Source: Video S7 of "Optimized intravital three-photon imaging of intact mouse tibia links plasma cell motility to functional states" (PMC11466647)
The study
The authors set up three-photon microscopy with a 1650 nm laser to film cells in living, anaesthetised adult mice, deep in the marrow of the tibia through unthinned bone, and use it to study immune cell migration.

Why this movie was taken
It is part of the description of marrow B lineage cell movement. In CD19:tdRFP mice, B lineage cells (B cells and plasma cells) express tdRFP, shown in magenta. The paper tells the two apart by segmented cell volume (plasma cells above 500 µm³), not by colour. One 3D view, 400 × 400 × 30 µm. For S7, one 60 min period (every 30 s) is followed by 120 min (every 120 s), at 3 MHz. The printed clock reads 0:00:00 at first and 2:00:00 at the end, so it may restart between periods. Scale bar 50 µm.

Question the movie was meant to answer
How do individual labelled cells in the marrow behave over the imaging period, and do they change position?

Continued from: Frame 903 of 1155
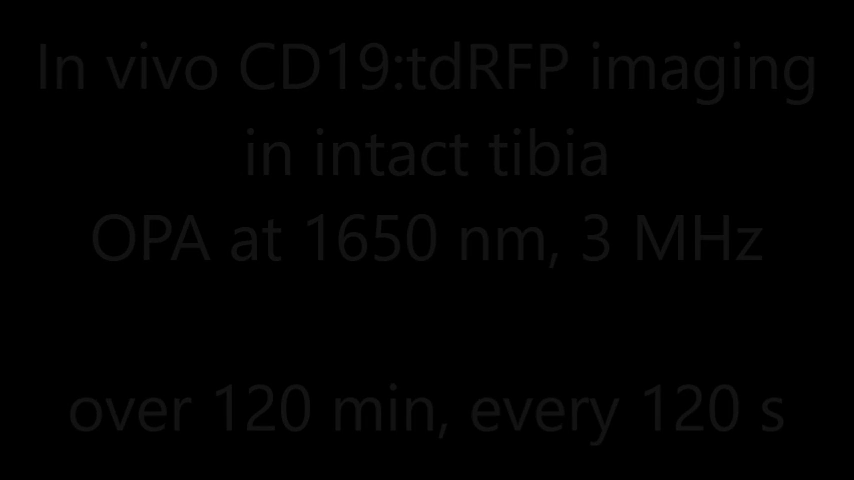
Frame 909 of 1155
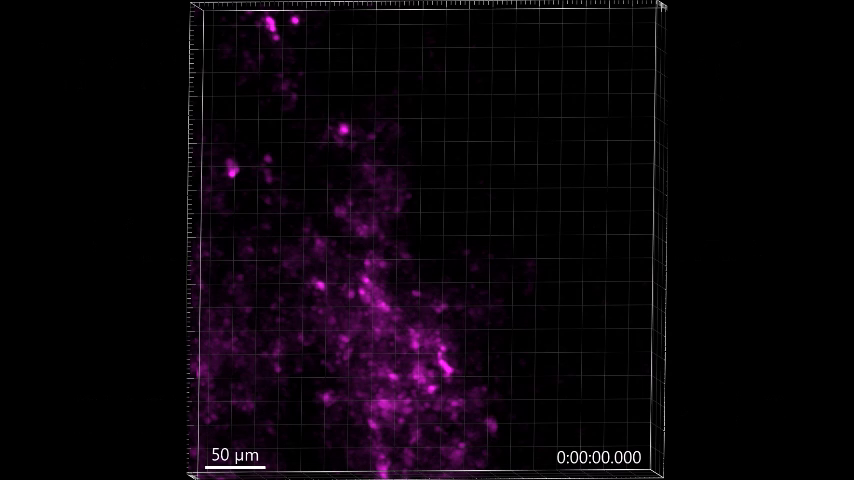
The B lineage cells are back in view at the start of the two-hour recording, with the clock reset to zero, and they occupy the same marrow as at the end of the first hour. A dense, branching territory borders a large unlabelled region, and bright cells lie within about 1-5 µm of where the lone rounded cell, the inner- and outer-flank cells, two central-column cells and the two brightest cells of the upper group stood at 60 minutes. So many matches in the same arrangement make it likely that most are the same cells, held in a lasting niche that is probably set by stromal cues and tissue architecture.

Replacement of any one cell during the break cannot be excluded. The isolated site holds one bright, two-lobed body, with its small neighbours about 30 µm away visible again. They had disappeared from view together inside a patch dimmed by image processing, so their return supports that reading, and the bright body is probably the surviving pair member. This single time point shows no movement; it is the baseline for testing two-hour residence.

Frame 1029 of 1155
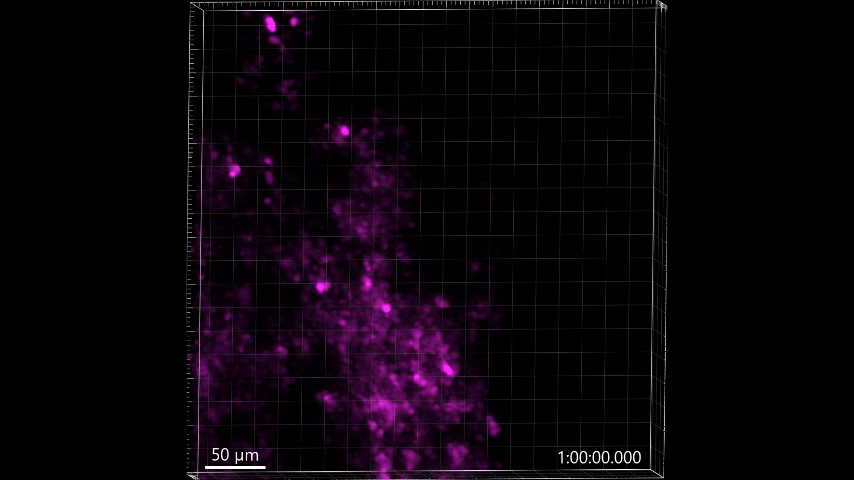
Over this hour, B lineage cells show lasting residence alongside local turnover. The lone rounded cell, the bright body at the isolated site, the inner-flank cell and the two brightest cells of the separate upper group all hold their places, shifting by only about 1 µm. Residence need not mean inactivity: the inner-flank cell's outline changes from one time point to the next, between roughly round and about 10 µm long, which could be shape change in place or a neighbour touching it.

The outer-flank body is continuous with an upper extension at first but not by about 6 minutes, and separate spots then reappear above its compact lower part several times, for example near 48 minutes. Other cells passing over or touching it now seem likelier than one elongated cell, though repeated extension and retraction is possible. A bright cell just inside that flank has dimmed by 10 minutes, and a bright spot lights up near the same place again around 36-42 minutes, while dimmer cells keep regrouping within the territory.

Stromal adhesion and survival cues probably favour these lasting positions. Such stability fits plasma cells, but without volumes it cannot identify them.

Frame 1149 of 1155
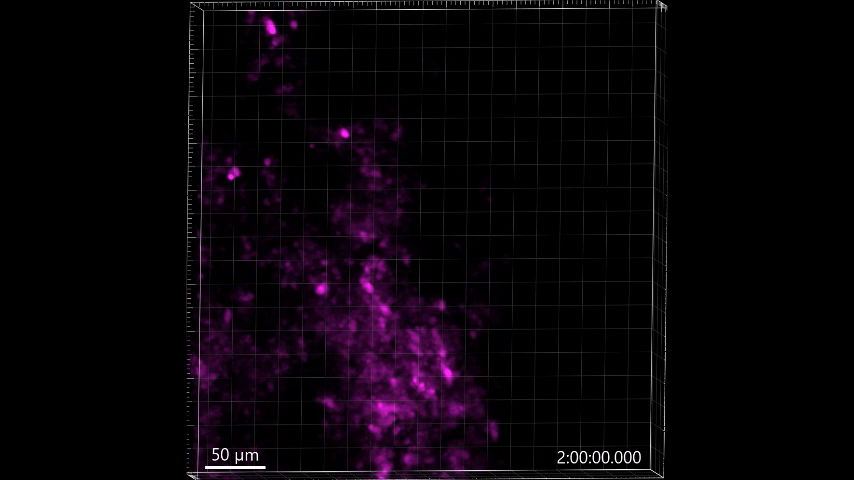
Over this second hour, the B lineage population keeps its layout, so several labelled cells now span the full two hours at nearly the same spots. The lone rounded cell, the inner-flank cell, the compact outer-flank cell and the brightest cell of the separate upper group have moved together by only about 2-4 µm since the start of this recording.

Holding position does not mean being still. The body at the isolated site alternates every few minutes between a two-lobed and a compact outline, with a lower and an upper lobe in the same arrangement each time; two touching cells explain this most simply, though one cell reshaping in place is possible. Two bodies in the central column also persist while their outlines lengthen and shorten.

Just inside the outer flank, a short row of bright cells stays throughout. A spot beside it comes and goes, most often bright between about 80 and 112 minutes, and is dim at 120, so cells probably pass through or change depth there. Local cues, perhaps stromal CXCL12, may keep this turnover within the territory. Long residence fits plasma cells, but only volume could identify them.

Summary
In mouse marrow, tdRFP-labelled B lineage cells combined lasting residence with local turnover. From other work, CXCR4, the receptor for CXCL12, retains plasma cells in marrow, and long-lived ones are unusually sessile (PMC11186632); neither receptor nor ligand was imaged here.

In the first hour, the dense territory and several bright cells stayed while dimmer cells regrouped. A central-column cell faded by about 25 minutes and an upper elongated body broke up just after 24. One of the isolated pair faded from 32 to about 38.5 minutes, and a cell in the separate upper group by about 39. The sharp dimming around the pair's partner at 48 minutes is a straight-edged image-processing patch, and the partner stayed in place.

The two-hour recording opened on the same layout, with the main bright cells within about 1-5 µm of their last positions. The lone rounded, inner-flank and compact outer-flank cells and the brightest upper-group cell then stayed for 120 minutes with about 2-4 µm of shared drift, while spots beside the outer flank came and went. Retention with limited exchange probably maintains the territory.

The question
Partly answered. Several bright cells hold their positions, as frames 211-691 show for the first hour and 909-1149 for the second recording, and some change outline in place. Most were probably the same cells throughout, about three hours in all, because their arrangement matches between frames 691 and 909; replacement of a single cell during the break cannot be excluded. Other cells fade from their spots: the clearest losses fall between frames 451 and 571, and turnover inside the territory continues to 1149. Crowding and the 30 µm depth prevent me from tracing a convincing crawling path, so speeds and the moving fraction stay unknown. B cells and plasma cells cannot be separated here without volumes; in the same mouse line, B cells were faster and displaced more than plasma cells (PMC12143615).

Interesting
1. The labelled territory borders a large region that stays nearly empty in both recordings. Bone, a large vessel or marrow unsuitable for B lineage cells could explain this. I am confident of the border, not its cause. Second-harmonic imaging of bone collagen, a vessel dye and a CXCL12 reporter would distinguish these.

2. Two bright cells vanished after about half an hour in one spot, without visible sideways crawling, and one of them lost almost half its brightness within 30 s. They could have moved in depth, entered a sinusoid or died; slight tissue drift could look similar, although a neighbour 20 µm from one of them stayed bright. I am fairly sure of the losses, unsure of the route. A thicker volume with vessel and death labels would test it.

3. The isolated site alternated between a two-lobed and a compact outline in both recordings, with the lobes in the same arrangement. Two cells in lasting contact explain this most simply, but one anchored cell reshaping is possible, so confidence is moderate. Sparse multicolour labelling would separate these, and integrin blockade would test anchoring.

